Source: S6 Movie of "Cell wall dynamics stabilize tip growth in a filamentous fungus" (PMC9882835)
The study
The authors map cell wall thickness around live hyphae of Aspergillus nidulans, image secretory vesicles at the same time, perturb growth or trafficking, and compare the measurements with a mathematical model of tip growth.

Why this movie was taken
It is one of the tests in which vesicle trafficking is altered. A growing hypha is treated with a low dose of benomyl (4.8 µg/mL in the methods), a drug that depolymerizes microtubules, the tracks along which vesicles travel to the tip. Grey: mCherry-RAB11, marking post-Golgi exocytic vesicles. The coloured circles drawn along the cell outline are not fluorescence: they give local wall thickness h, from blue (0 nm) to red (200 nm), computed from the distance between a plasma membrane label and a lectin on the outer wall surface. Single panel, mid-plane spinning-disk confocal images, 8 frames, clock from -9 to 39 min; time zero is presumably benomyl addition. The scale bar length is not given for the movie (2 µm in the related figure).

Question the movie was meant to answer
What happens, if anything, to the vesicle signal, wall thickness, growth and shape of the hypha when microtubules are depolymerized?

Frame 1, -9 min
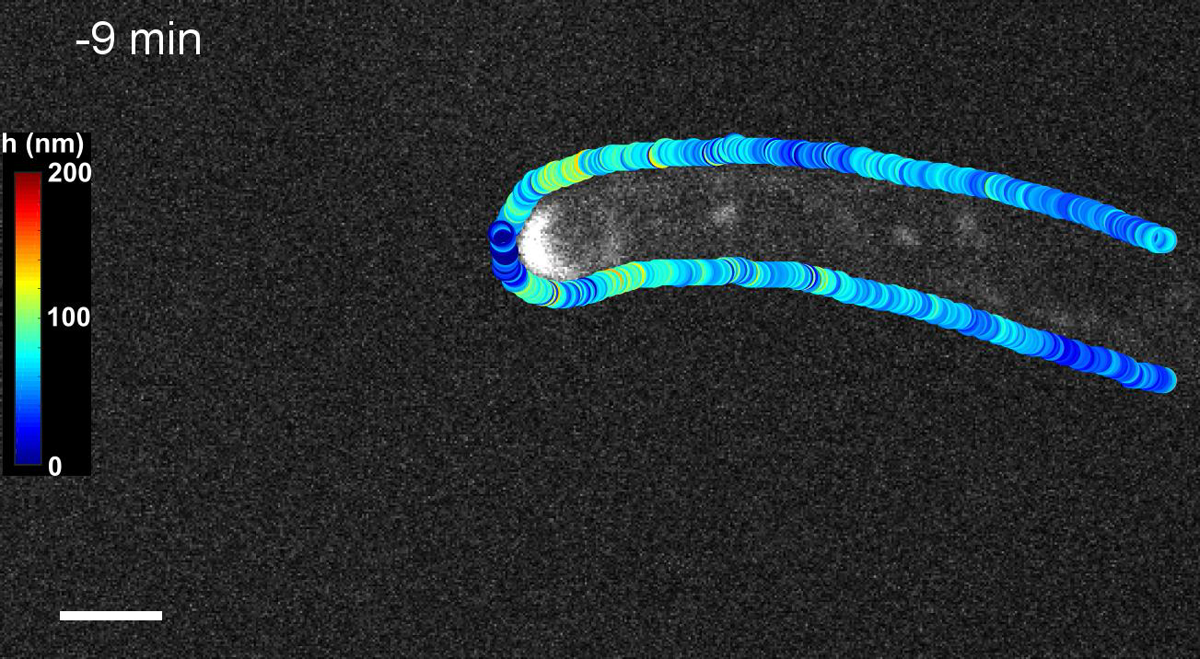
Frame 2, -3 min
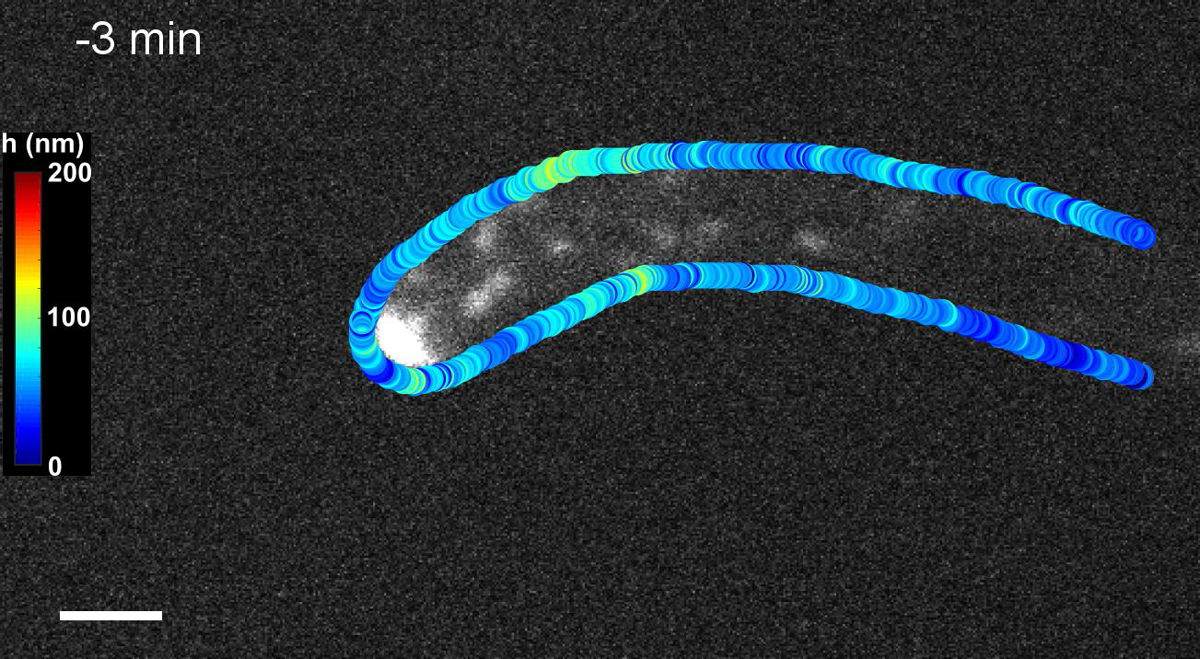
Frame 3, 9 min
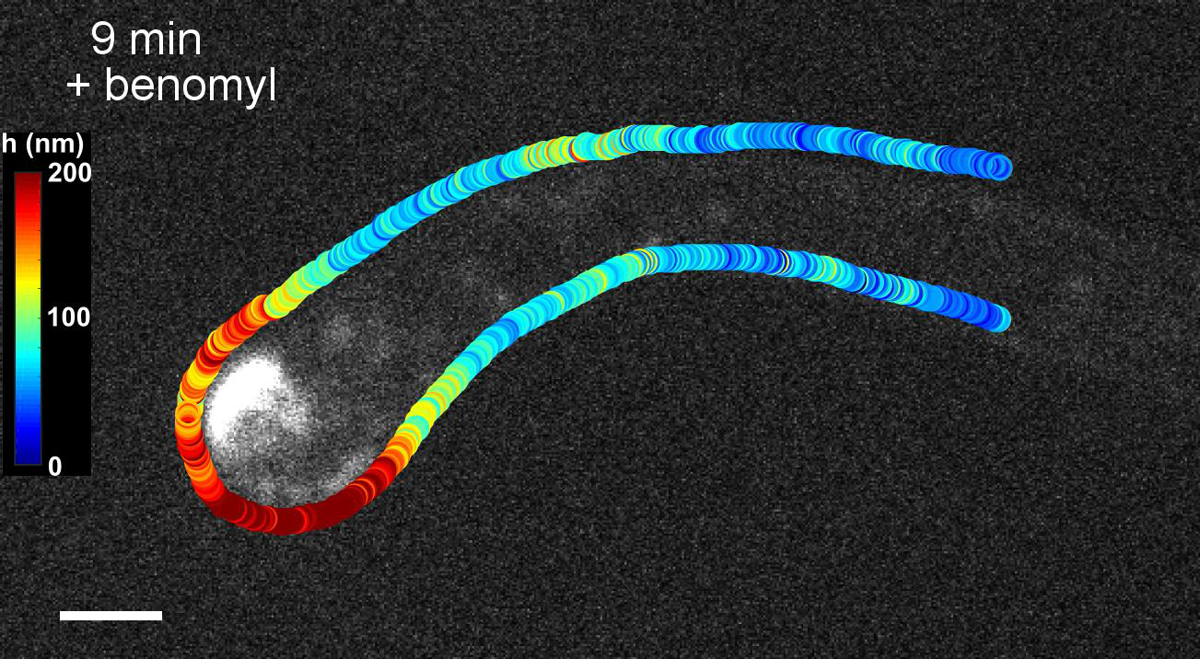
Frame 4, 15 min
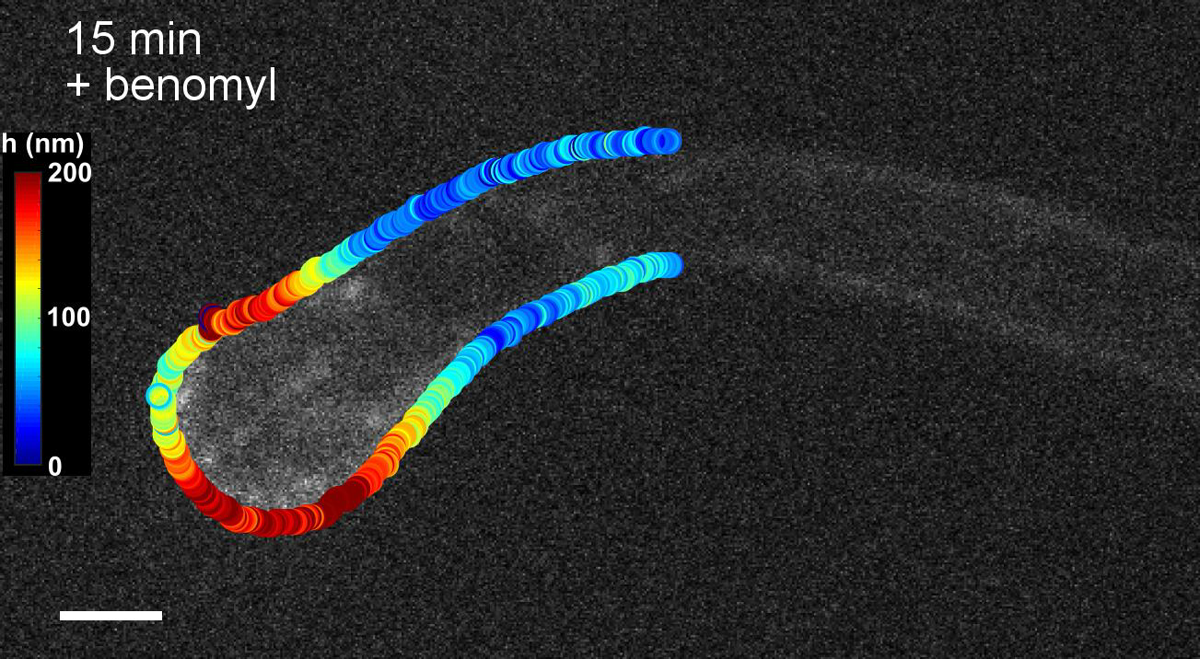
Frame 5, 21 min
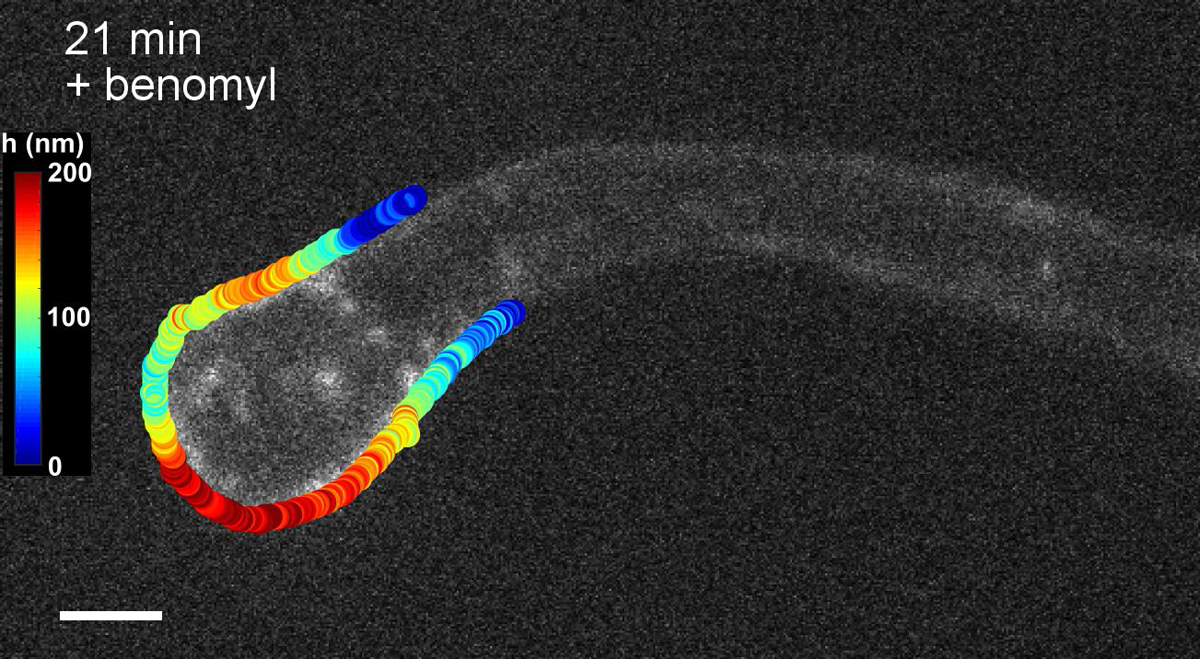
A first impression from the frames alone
A fixed thick-wall landmark on the shank disappears, and measured neck wall falls while the bulb is thick. Seen: a patch of about 100-130 nm on the former upper shoulder stays at nearly the same material position at -9, -3 and 9 min. At 15 min the same place reads only about 40-60 nm. The upper neck also drops, from about 60-80 nm at 9 min to about 40-60 nm at 15 min and near 0-20 nm at the end of the trace at 21 min. The trace then shortens, and later trace ends read higher at other sites. My earlier notes called the shank simply unchanged or thin. Inference: mature wall that is not visibly expanding should not lose half its thickness in 6 min. Either the thickness readout shifts after the drug (changed membrane or lectin label, tilt out of the mid-plane, fit failure) or shank wall is actively eroded or remodelled while the bulb thickens. A readout shift would also affect how far the bulb-to-shank contrast can be trusted.

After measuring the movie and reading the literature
Old wall's thickness reading falls behind the bulb
In one fungal hypha treated with a microtubule drug, the measured thickness of the older wall behind the swollen tip fell by about 40% in 6 minutes; the fall in the readings is real, but whether wall was lost is untested and a measurement fault seems more likely.

The claim rests on one hypha (1 of 1 with benomyl). The tests that would settle the cause, raw membrane and lectin profiles, a z-stack and a solvent control, could not be run.

A growing hypha lays down wall at its tip; the wall behind it no longer expands and should keep its thickness. Here a thick patch left at a bend serves as a fixed mark. Decoded from the colours, it reads 98, 94 and 108 nm at -9, -3 and 9 min, then 60 nm at 15 min. The upper neck falls from 66 to 42 nm and reads 9-32 nm at 21 min. The patch leaves a weak bump, so it does not vanish entirely. The lower wall, not mentioned by the first reader, also drops by 5-22 nm.

This is more than ordinary noise. In the four movies usable as baselines the largest 6-min fall of a shank segment was 16 nm, against 32 nm here. The paper's own two example marks persist for about 20 min and side-wall thickness varies by about 5%.

Is wall being removed? Probably not, but this is inference. Both walls drop together, which sideways colour misalignment would not give, while defocus with an axial colour offset or a biased fit could. The low readings come before the shank stops being traced. Drug experiments lacked the confinement that keeps mid-plane focus. A truly 20-nm neck under about 1 MPa should widen by roughly 20% by my estimate; the later RAB11 outline shows about the earlier width.

Several results go against an artefact. The neck does not narrow as strong defocus predicts, trace ends are not consistently low, the fall is coherent, and the near-zero patches in S1 look persistent rather than sudden. The 15 min fall alone is too small for width to exclude real thinning. I leave about 20% for real loss or compaction.

The paper shows the effect without remark: Fig 5F has the blue shank at 15 min and a dark-blue shank on both sides at 21 min, over a longer stretch than the movie. The text reports the thickening tip, and the Discussion says no notable systematic thinning was seen; one hypha does not refute that.

Consequence, for this hypha only: shank values from 15 min on are a poor baseline. The bulb result survives: its lower side already reads about 195 nm at 9 min, when most of the shank still repeated its earlier values within about 10 nm. An error of 20-40 nm could not create that thickening, though it would inflate the later contrast.

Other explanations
A. Real thinning of mature wall behind the bulb (erosion, remodelling or compaction): about 22%. For: far above noise; large losses on the neck of both walls; Fig 5F shows low values on both walls at 21 min over a longer stretch; no narrowing as defocus predicts. Against: no widening; 9-32 nm is hard to accept for a pressurised, unswollen neck; possible recovery at 27 min. The 15 min fall alone (66 to 42 nm) would widen the neck by only about 5%, so width cannot exclude real thinning at 15 min.

B. Pure lateral colour misregistration: under 5%. It predicts opposite signs on the two walls; measured opposite-sign part 2-15 nm against shared 19-37 nm.

C. Colour decoding or display scaling: under 3%. Same colour bar throughout, grey background 31-33 in all frames, bulb not lowered.

D. Thinning by stretching: under 5%. Shank width changes -3% to +6% from 9 to 15 min.

E. Trace-end artefact alone: not sufficient. At 15 min the low stretch is about 300 px (6 µm), and ends are not consistently lower.

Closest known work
Nearest, opened: PMC9882835 (the source paper). Same hypha and same fall visible in Fig 5F, not described; its S4B marks are the same kind of landmark but persist, without drug. What is left as new is only the measurement of the fall and the doubt it raises about shank values; true thinning is not established.
Opened, keyword passages only: PMC12069525, Trichoderma reesei; benomyl stops growth and vesicle motility, and subapical cells secrete and endocytose. The passages read contain no wall-thickness measurement.
Not opened, abstracts only: PMC4425547 (chitin synthase transport) and PMC4860496 (actin cables), both A. nidulans; no shank thinning in the abstract openings seen.
No report of subapical wall thinning after microtubule loss came up in six searches. The fission yeast papers that introduced the method did not come up and were not checked.

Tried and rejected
- Contour registration to rule out landmark drift: the fall remains.
- Same-sign versus opposite-sign split to test misregistration: mostly same sign.
- Trace-end comparison: no consistent end bias; this went against a simple edge artefact.
- Width as a test of strong defocus: no narrowing at neck or landmark, against my reading. The RAB11 outline is narrower than the earlier contour at x=700-920 from 21 min, hinting at rear defocus, but the two edges are defined differently and this lies behind the region of the fall.
- Unregistered fixed-x bins gave a smaller upper fall and no fall of the lower segment mean, because they mixed bins present in some frames only.
- The RAB11 width at x=400, 21 min (179 px) is contaminated by the coloured circles and was not used.
- The third S1 hypha had unreliable bins (1-99% range about -88 to +87). S7 is not a no-change control because its whole wall thickens.

